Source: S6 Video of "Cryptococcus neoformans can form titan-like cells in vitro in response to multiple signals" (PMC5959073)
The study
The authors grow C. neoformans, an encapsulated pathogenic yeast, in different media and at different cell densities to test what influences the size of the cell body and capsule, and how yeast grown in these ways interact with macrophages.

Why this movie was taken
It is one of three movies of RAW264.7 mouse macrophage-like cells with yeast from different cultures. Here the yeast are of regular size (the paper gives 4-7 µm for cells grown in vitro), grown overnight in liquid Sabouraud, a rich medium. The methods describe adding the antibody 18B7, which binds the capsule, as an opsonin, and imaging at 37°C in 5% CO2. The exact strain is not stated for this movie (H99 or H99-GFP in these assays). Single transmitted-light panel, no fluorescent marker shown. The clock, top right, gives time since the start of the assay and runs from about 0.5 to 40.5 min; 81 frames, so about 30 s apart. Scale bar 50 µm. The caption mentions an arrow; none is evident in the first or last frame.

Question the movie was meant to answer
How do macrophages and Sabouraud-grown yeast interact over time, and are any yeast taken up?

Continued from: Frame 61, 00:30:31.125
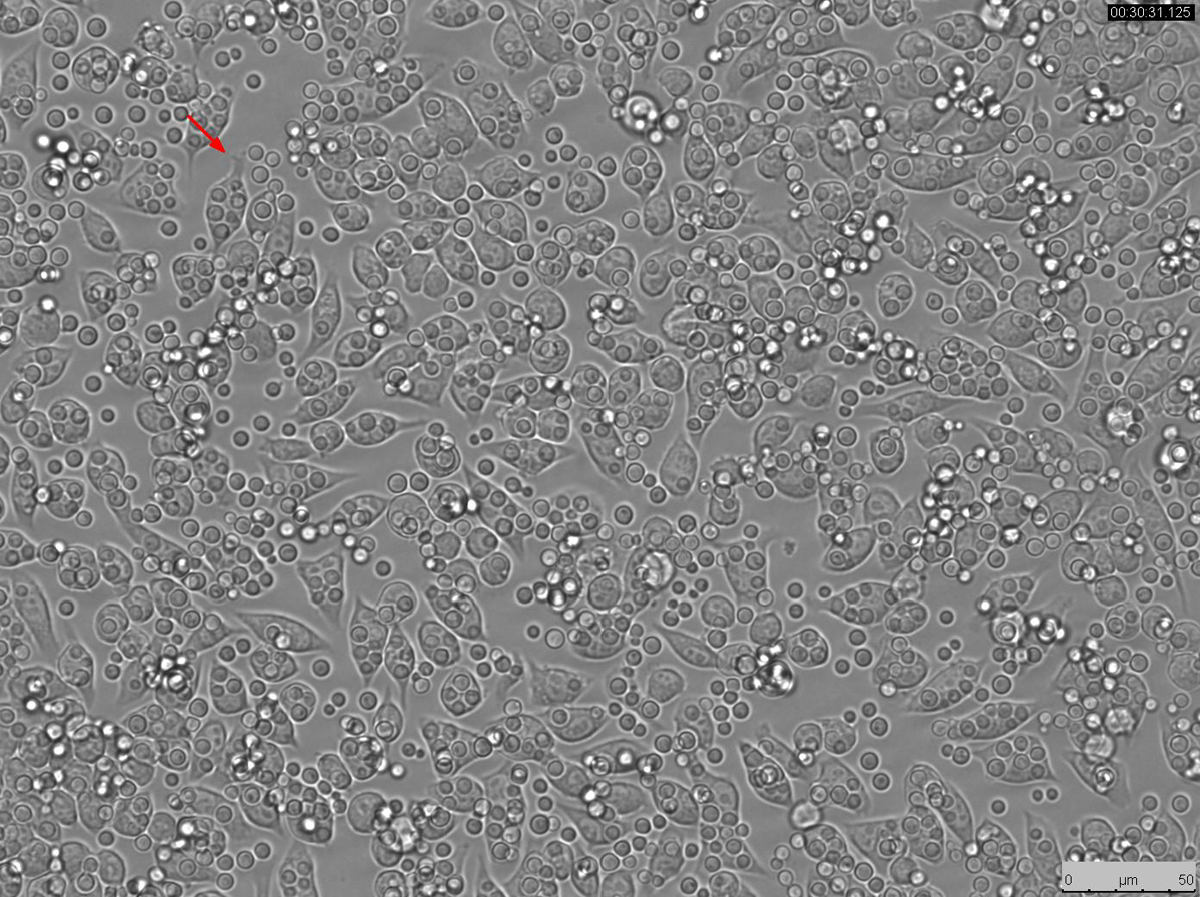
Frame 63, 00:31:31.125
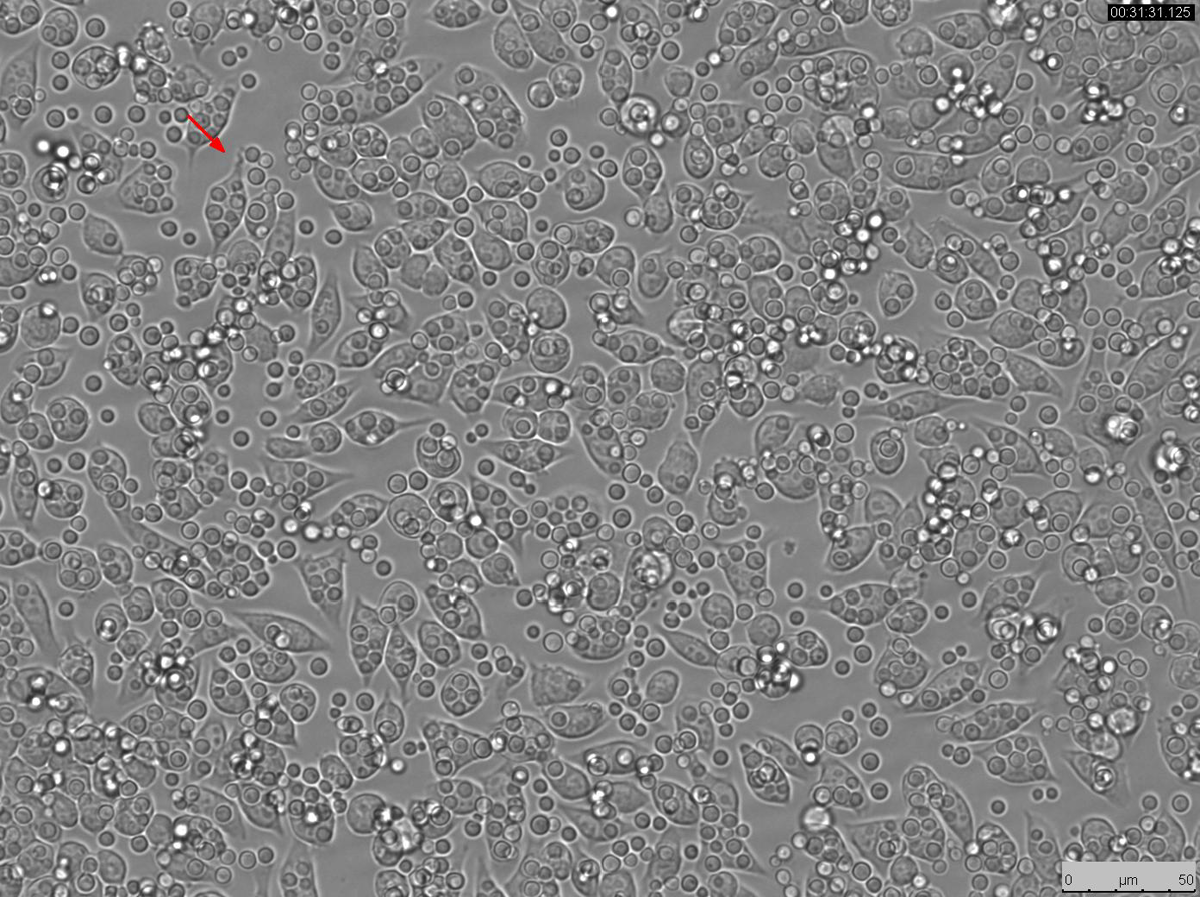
The second arrowed macrophage is now probably making contact with a free yeast. Its pointed tip, faint and broad at 30.5 min, condenses by 31.5 min into a darker, knobbed process that ends against the nearest yeast. That yeast and its immediate neighbour move together about 2 µm toward the tip in the last 30 s, while more distant free yeast keep their places. Antibody-coated capsule may be engaging Fcγ receptors here, stabilising actin at the tip and perhaps pulling weakly. No membrane surrounds the yeast, so this is contact or early tethering. The yeast already inside the cell's outline stay put.

On the round central macrophage, the bright surface yeast has moved clear of the outline, leaving a large ring-like yeast plainly visible within it. A bright rounded cell near the top loses some glare around a similar ring, while the folded macrophage at the right becomes somewhat brighter again, so these surface changes are not synchronised. The compact group that landed near 7 min loosens into separate yeast, again favouring stacking over enclosure.

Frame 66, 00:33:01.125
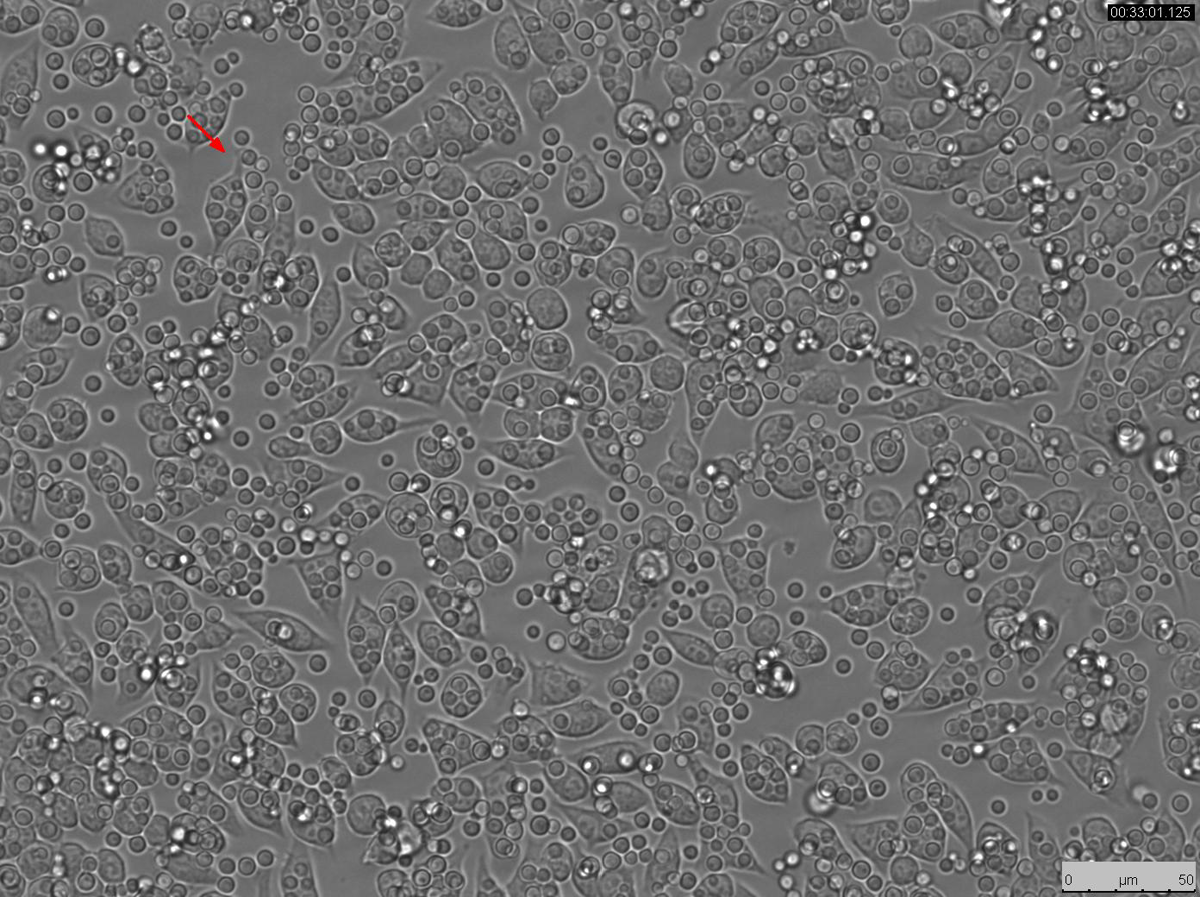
The second arrowed macrophage keeps its pointed process against the free yeast, and the nearest one edges another 1 to 2 µm toward the tip. That suits continued tethering through antibody-coated capsule, but about 1.5 min after contact no membrane rim closes around it. Another yeast lands just beyond the tip by 33 min.

A heavily loaded macrophage at lower right probably gathers its attached yeast. Loosely spaced bright spheres at its upper margin draw into a tight, strongly refracting cluster by 32.5 min and remain there at 33 min. Fcγ-receptor-linked actin movement or capsule bridging by 18B7 could do this, although settling and stacking fit too, and nothing shows ingestion.

Rounded macrophages keep changing their surface. One near the right edge shifts toward its rounded neighbour and loses some glare around a ring-like body. Yeast still drift in: a bright one in open space at 32 min is a sharp ring on the substrate by 32.5 min, and others appear by an elongated macrophage at 33 min.

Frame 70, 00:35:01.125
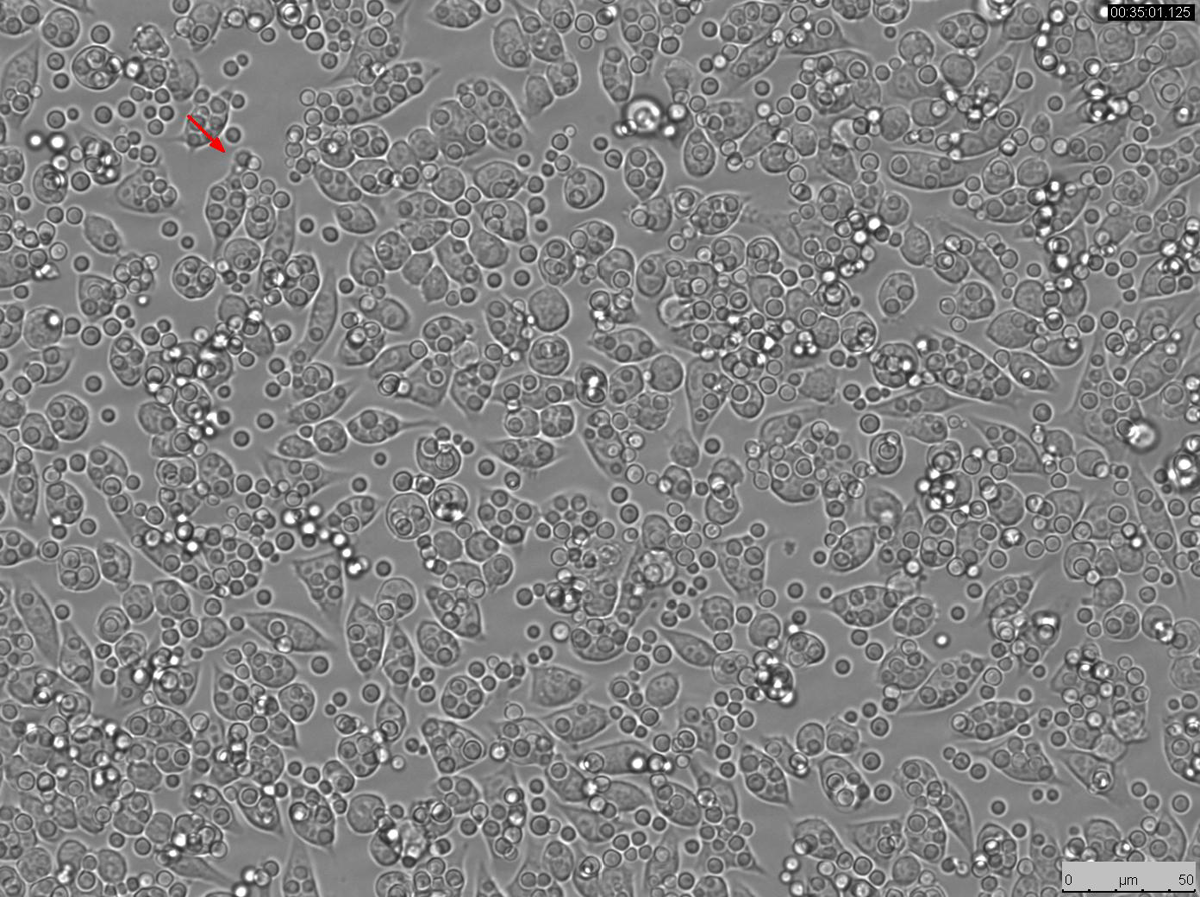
The second arrowed macrophage begins to convert its tether into engulfment. Between 33.5 and 35 min the slender process thickens where it meets the nearest yeast, and that yeast moves about 2 µm into line with it. By 34.5 to 35 min a ragged fringe of membrane runs up and over this yeast, which darkens as its height changes. Fcγ-receptor-driven actin membrane advancing along the capsule would explain this, some 3 min after contact. The neighbouring yeast are drawn along but remain outside, and whether the fringe has closed cannot be seen in one plane.

Elsewhere macrophages gather yeast without visible ingestion. Right of centre, bright yeast strung along one loaded macrophage's margin draw into a compact group by about 34 min and stay together at 35 min. Receptor-linked actin pulling or 18B7 bridging between capsules could hold them, though stacking would look similar. The tight cluster on the heavily loaded macrophage at lower right partly loosens into separate yeast, so a compact cluster does not reliably lead to engulfment.

A round macrophage near the top centre becomes strongly refracting by 35 min with yeast at its sides. It was already round, so it has probably lifted or lost adhesion. Delivery continues as a chain of bright yeast arrives left of centre by 34.5 min.

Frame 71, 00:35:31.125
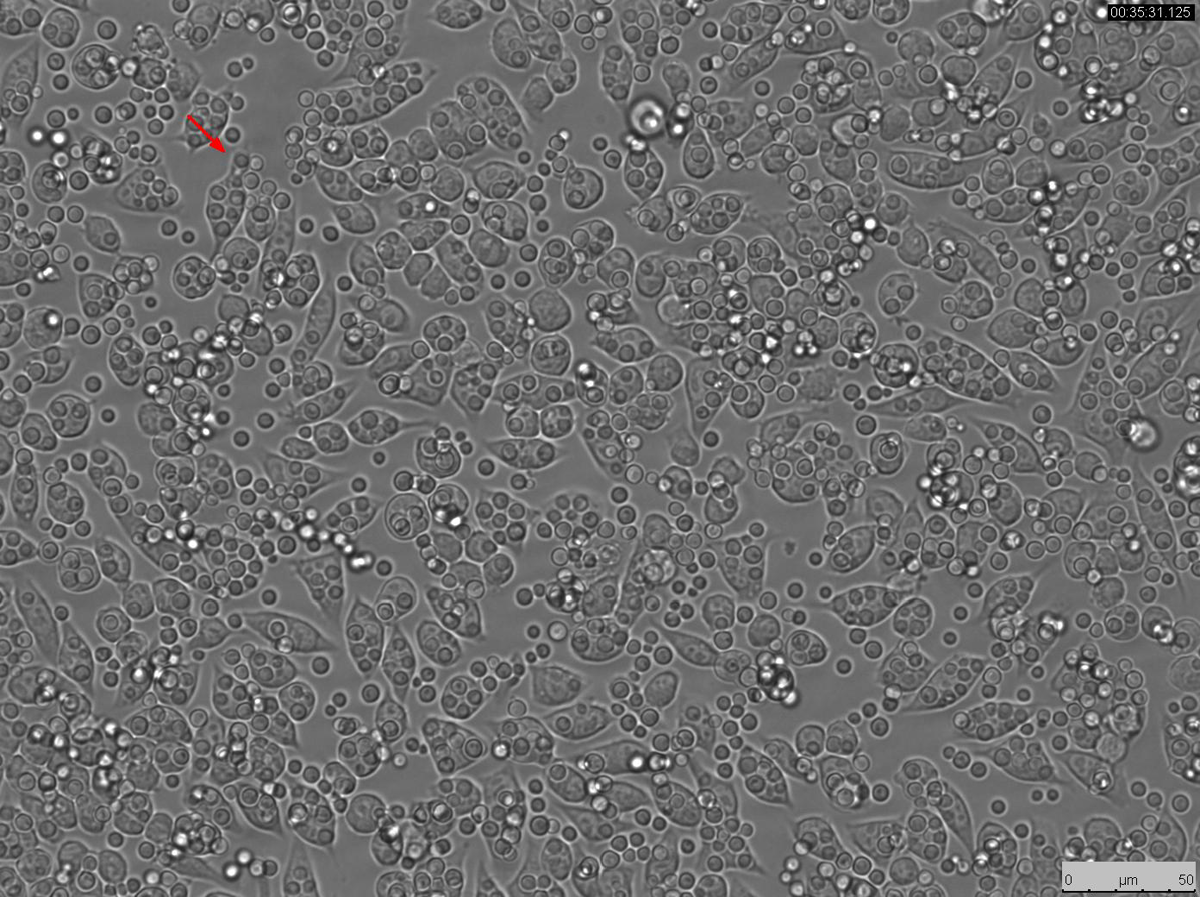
The second arrowed macrophage now has its tip yeast held inside the process. Cell outline runs up both sides of the yeast and a ragged fringe extends past it, while the paler neighbouring yeast still lies outside. The yeast moves only slightly over this half-minute, but it is about 4 µm closer to the yeast already in the cell body than at 32.5 min. Roughly four minutes have passed since contact. The first arrowed macrophage had a rim past its yeast within about 1.5 min, so the narrow starting protrusion may have delayed engulfment here, although one pair of events cannot show that. Closure is not resolved in this plane.

Elsewhere macrophages mostly hold the yeast they already have. A single bright yeast appears over a macrophage in the upper centre that already has yeast-like rings within its outline. The bright chain left of centre spreads into a slightly longer, looser line, so its members are still settling or drifting and are not firmly held.

The rounded macrophage near the top centre stays strongly refracting. The rings inside most other macrophages barely move, in keeping with yeast already ingested or firmly attached.

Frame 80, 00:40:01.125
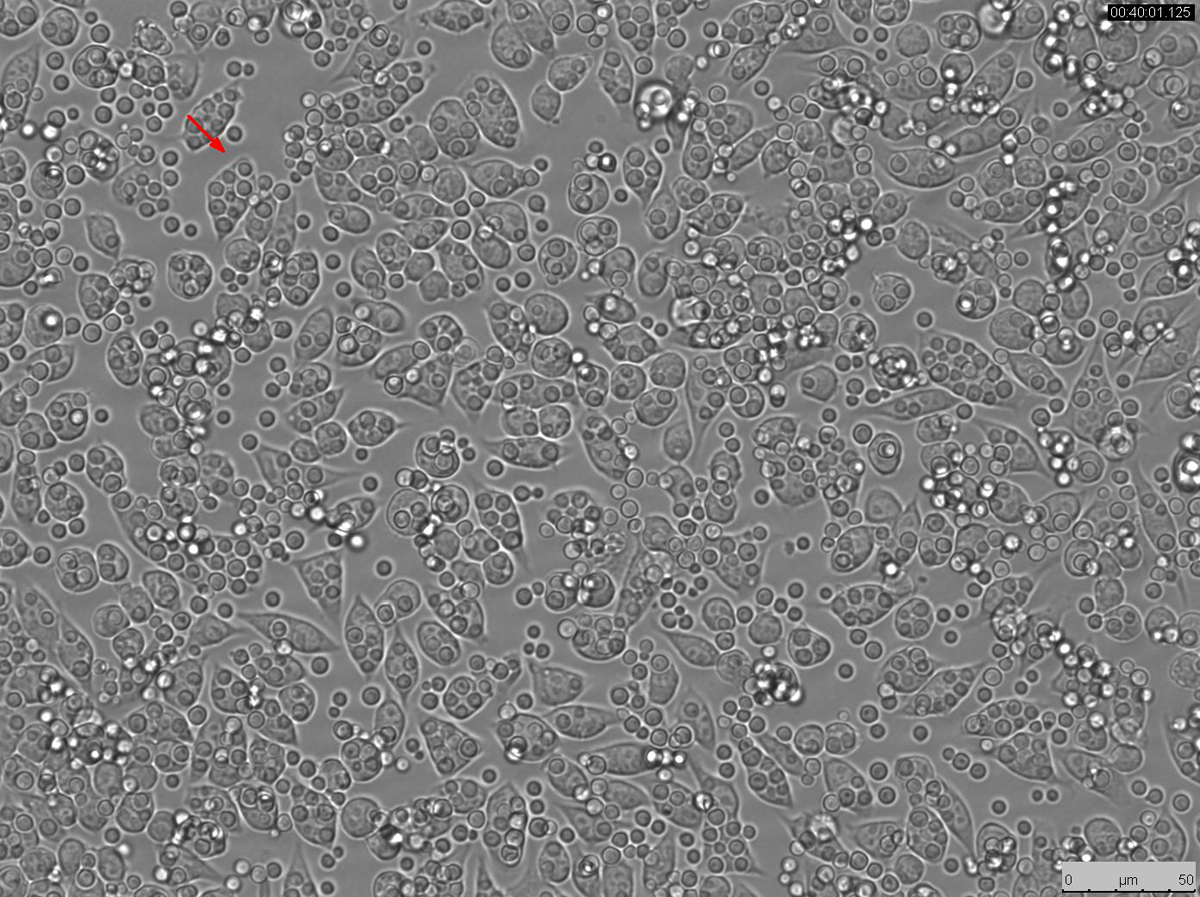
The second arrowed macrophage takes in its tip yeast and then two more. From 35.5 to 37 min the process shortens and the first yeast is drawn down with it, ending about 7 µm nearer the yeast already in the cell body by 38 min. By 37.5 to 38 min the membrane has extended around the paler neighbour, and by 38 to 38.5 min the broad side of the front also encloses a third yeast just below. All three lie inside one smooth outline at 40 min. Antibody-engaged Fcγ receptors probably drove actin-rich membrane around the capsules while actomyosin retracted the process. A cell packed with yeast is therefore not yet saturated. Spreading over or under the yeast could look similar, but the inward transport makes that less likely; closure is still not directly seen.

Elsewhere many yeast remain bound without visible uptake. The bright chain left of centre shortens into a tighter group against neighbouring cells, by settling or surface pulling, and new bright strings lie over macrophages at the right. A strongly refracting round cell near the right edge loses its glare by about 37.5 min, probably by respreading or settling, whereas the one near the top centre stays round.

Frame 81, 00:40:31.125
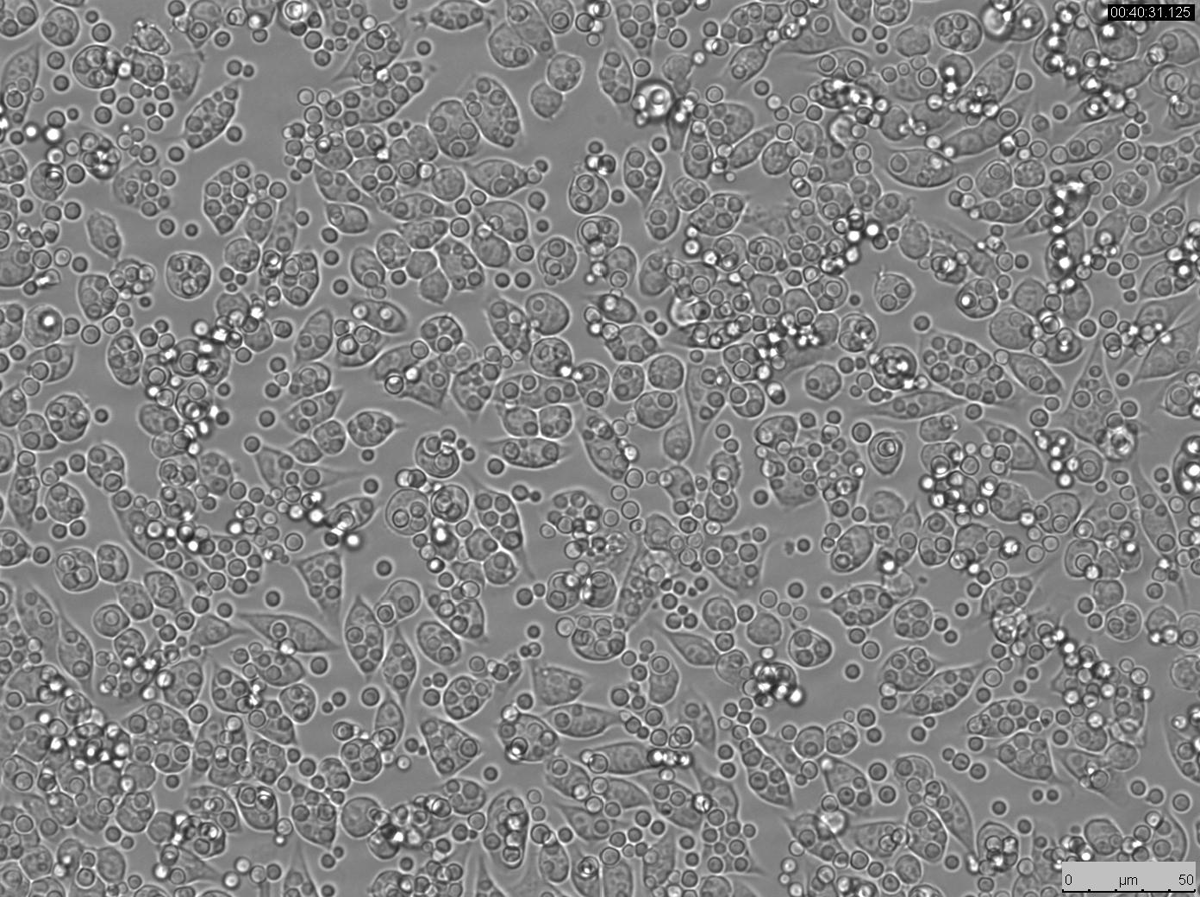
The second arrowed macrophage becomes more compact around its enlarged load. Its opposite pointed end becomes blunt, and the three newly surrounded yeast shift by 1 to 2 µm together with a yeast that was there before, as expected if all are carried in one cell. They are not visibly drawn deeper. Actomyosin contraction after Fcγ-receptor-driven membrane extension would suit this, but phagosome closure remains unproven, and neighbours touching the cell shift too.

Binding and delivery continue at the end of the recording. An oval macrophage nearby that held one bright yeast now has two, while a bright yeast over another loaded macrophage dims, by settling or a change in height. Most clusters and yeast-filled macrophages barely change, and the refractile cell near the top centre stays round.

Over 40 min, the two arrowed encounters support uptake of antibody-coated, regular-sized yeast. The first macrophage went from no yeast to three within 9 min, and the second added three in about 4 min though already loaded. How many yeast are inside each cell cannot be counted exactly from one plane.

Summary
RAW264.7 macrophages catch and very probably ingest non-motile *Cryptococcus* that settle onto them. From other work, yeast opsonised with 18B7 are taken up through Fcγ receptors (PMC10425417), which drive actin-rich membrane around the particle. These molecules are not visible here.

At 0.5 min many macrophages have no yeast or only one within their outline. Yeast keep settling throughout. The first arrowed macrophage extends to an almost stationary yeast, touches it by about 6.5 min, surrounds its outline by 8 to 9.5 min, and has drawn it about 12 µm inward by 16 min. The same cell takes a second yeast at its lower margin by 9.5 min and a third at its opposite end by 15 min, and shows about five rings at 21 min. The second, already loaded, reaches toward free yeast from 25 min, makes contact by 31.5 min, wraps the first yeast by about 35 min, and by 38.5 min has three new yeast inside its outline.

By 21.5 min many macrophages contain several yeast-like rings, and at 40.5 min some are packed with them and look more compact. Bright clusters remain bound or stacked on others, and loosely attached round macrophages also settle, some spreading or ruffling later.

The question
Sabouraud-grown, regular-sized yeast are very probably taken up, often several per macrophage. The movie answers the question partly: the course of interaction is clear, but completed internalisation is not proven. The best sequences are the two arrowed encounters, 5.5 to 16 min and 31.5 to 38.5 min; in each, membrane passes around a yeast that began outside and the yeast then travels into the cell while unattached yeast nearby do not. Comparing 0.5, 21.5 and 40.5 min shows yeast accumulating within macrophage outlines. One focal plane cannot separate every ingested yeast from one above or below, and this movie alone cannot show effects of yeast size, medium or antibody.

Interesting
1. Loaded macrophages keep taking yeast, and one cell can engulf at two or three sites within minutes. Membrane supply and receptors may not yet be limiting at this yeast size. Fairly sure; yeast sitting on top would inflate the load. Test: label outside yeast with a membrane-impermeant dye, image in depth, and relate each new uptake to existing load.

2. Contact-to-wrapping time differs: about 1.5 to 3 min in the first encounter, about 3 to 4 min in the second, which started from a thin spike. Antibody density, capsule thickness or the narrow protrusion could set this delay. Low confidence, from two events. Test: measure many encounters with an actin reporter, varying 18B7 dose and blocking Fcγ receptors.

3. Bound yeast move over macrophage surfaces without being ingested: one crosses a round central cell at 29 to 31.5 min and leaves its outline, and clusters tighten and loosen again. Binding therefore need not lead to uptake, perhaps because the upper surface supports less membrane advance than the spreading edge. The movement is fairly certain, its cause is not. Test: image in depth with an actin reporter and compare uptake of yeast bound at the edge and on top.

